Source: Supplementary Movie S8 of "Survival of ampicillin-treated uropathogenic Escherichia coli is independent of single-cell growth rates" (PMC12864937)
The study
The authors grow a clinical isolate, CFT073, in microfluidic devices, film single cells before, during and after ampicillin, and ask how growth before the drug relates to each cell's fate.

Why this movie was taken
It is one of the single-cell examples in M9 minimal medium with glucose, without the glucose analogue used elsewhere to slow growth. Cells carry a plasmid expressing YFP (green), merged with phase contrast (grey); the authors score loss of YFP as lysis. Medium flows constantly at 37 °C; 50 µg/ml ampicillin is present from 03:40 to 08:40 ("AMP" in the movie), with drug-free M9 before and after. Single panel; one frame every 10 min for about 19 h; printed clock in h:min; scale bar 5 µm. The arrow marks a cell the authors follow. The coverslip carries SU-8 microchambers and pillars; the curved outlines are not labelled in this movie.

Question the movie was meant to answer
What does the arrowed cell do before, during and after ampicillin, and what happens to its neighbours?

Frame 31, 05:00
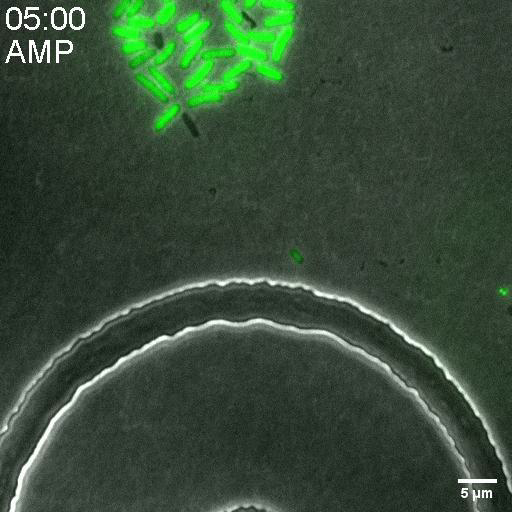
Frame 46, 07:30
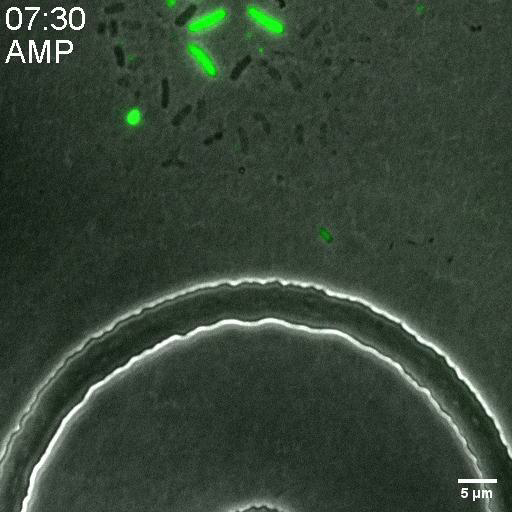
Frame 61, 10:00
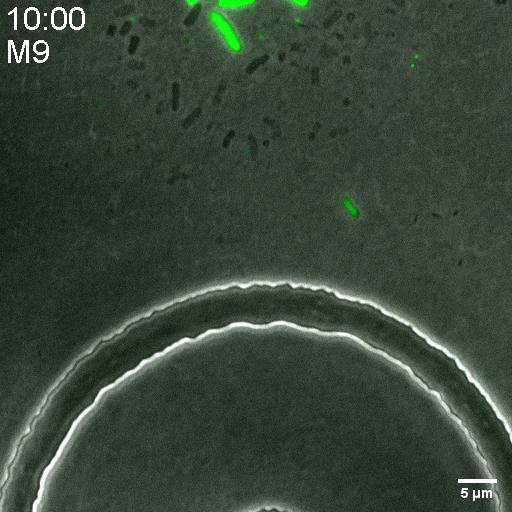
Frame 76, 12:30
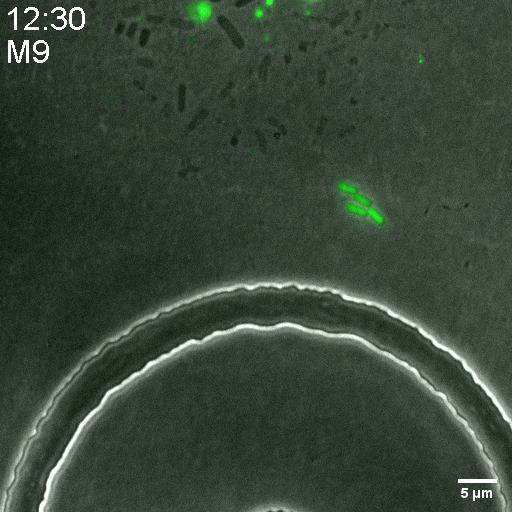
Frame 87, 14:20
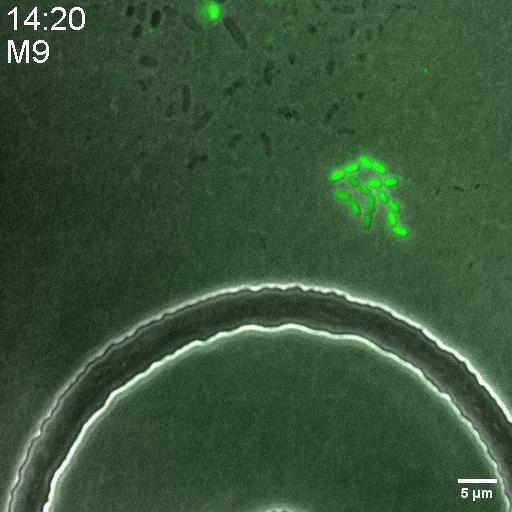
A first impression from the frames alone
Rods that survive five hours of ampicillin lyse 1.5–2 h after its removal, possibly as growth speeds up. Two rods lose YFP at 10:00–10:10 and 10:20–10:30, well after the drug ends. The measurable one lengthens from about 5.3 to 5.7 µm between 06:50 and 07:30, only to 5.9 µm by 08:40, then to 6.8 µm by 10:00. It appears to grow faster after removal than late in the drug, although measurement error is close to these gains. Inactivated PBPs stay acylated until replaced, so renewed growth may add wall faster than cross-linking capacity returns. This delayed death means survival scored at the end of treatment would count doomed cells as survivors.

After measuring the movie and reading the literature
Two ampicillin-outlasting rods burst after drug removal
Two of two bacteria that could be followed past ampicillin removal burst about 1.5 to 1.8 hours later, but the one whose full length could be measured had lengthened at the same pace before and after removal and the other showed no lengthening, so renewed growth is not shown to be the trigger, and the paper already plots such late deaths.

The deciding experiments cannot be done with these movies: labelling new wall, slowing growth only after removal, and measuring leftover drug. What follows separates what is seen from what is guessed.

Seen: two rods outlive five hours of ampicillin and burst in drug-free medium. The lower rod is bright at 10:20 and a dark ghost at 10:30; the upper-left rod is bright at 10:00 and gone at 10:10. Ghosts rule out loss of focus. A third rod vanishes as the field shifts, so its fate is open. The count is 2 of 3.

The suggested growth speed-up is not found. In the only rod measurable on both sides, length rises 0.47+/-0.05 um/h on drug and 0.60+/-0.10 after, with a slope change at 08:40 of 0.00+/-0.09; three other edge definitions agree. The late-drug slowing rests on four frames. The upper-left rod was static on drug, and the part still in view keeps the same span until it bursts, though the image edge clips it.

Other movies contain candidates for late loss of YFP in elongated cells, in 4 of 4 opened, but only 1 or 2 each; most cells left are rounded or amoeboid. Some results go against me. In both glucose-analogue movies the first detector records more losses after removal than in the last drug hour, and one cell there lengthened faster after removal, though its area did not. That detector missed both known rods and the events are few, so I give this little weight, but it keeps the growth idea alive at about 10%. In the two M9 movies losses do not rise at removal.

The paper's larger counts cover the main point. Its text says some cells lysed after withdrawal; Fig. 3c shows M9 intact cells falling smoothly from roughly 17-19% to 8-10% in five hours, without a step. Survivors are defined by regrowth and are 1.6%. Fig. S8 records a few cells that start growing in washout and then lyse. Surviving lineages in LB also elongate strongly in washout. Elsewhere, PMC10090945 describes 'failed persisters' that grow after ampicillin and then often lose membrane integrity.

The simplest account is the tail of ordinary ampicillin killing in damaged cells (about 70%, inferred, mechanism untested). Nothing here extends beyond these two rods. What is left as new is two length traces without a speed-up.

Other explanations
1. Growth speeds up after removal and outruns cross-linking (the reader's reading): about 10%. For: L lengthens before lysis; the S9 length change; more YFP loss after removal in S7 and S9; the Fig. S8 class. Against: slope change 0.00+/-0.09 um/h in L; UL lyses with a flat visible span; no step in Fig. 3c.
2. Growth at an unchanged rate, with L reaching a critical length or defect: about 20% for L alone; overlaps with the best explanation. For: steady growth to lysis; PMC10333910 links filament length to lysis on drug (abstract). Against: UL.
3. Residual ampicillin at 10:00: about 5% as sole cause. For: medium diffuses through a membrane. Against: the arrowed cell has divided by about 10:50 in this field (supplied frame sheets). Not directly testable.
4. Washout shock: about 3%. The field jumps at frames 53-55 and a round YFP body is gone at frame 55 (a check event at frame 54), but the rods lyse 80-110 min later.
5. Focus or frame loss: rejected for L and UL (ghosts remain); open for UR.

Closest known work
Nearest: PMC12864937, the source (opened): same strain, drug and device; reports and plots lysis after removal. Left as new: only the length traces of two rods, which show no speed-up.
PMC10090945 (opened at passages): 'failed persisters' grow after ampicillin, do not complete division, stop and often lose membrane integrity, about 2% of persisters. Same: growth after the drug, then death. Differs: those initially resembled damaged, misshapen cells; L is a rod that was already elongating on drug.
PMC12074638 (opened at passages): ampicillin in microchambers; L-form-like growth, growth arrest and intact cells that do not regrow. No late lysis aligned to growth in the passages read.
PMC10583663 (opened at passages): meropenem recovery with abortive daughter cells; states that beta-lactams bind PBPs covalently and irreversibly.
PMC10333910 (opened at passages; abstract): lysis probability rises with filamentation during treatment.

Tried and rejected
Bounding-box detector: missed both known rods in the main movie (vesicles and neighbours in the box; UL at the edge), so its hazards are only indicative whichever way they point. Mask detector: finds L, but excludes edge objects and non-rods, so it misses UL and gives 1-2 post-drug events per movie; too few for rates. Tracks: S7 frame-141 cell jumps between cells (-1.36 um/h on drug) and is not used; S7 frame-136 and S10 frame-103 tracks are too short; a supposed S6 non-lysing rod locked onto a 1.4 um body. An S6 oval grew at 0.43+/-0.03 per h in area after removal (12 frames) and was flagged as an event at frame 122, but by eye it swells and stays bright beside a dark ghost (still bright), so it is a detector error and shows growth after removal without YFP loss in the frames viewed. L frames 55-56 (merged with UL), 53-54 (stage jump, focus) and other soft-focus frames were left out of the fits.

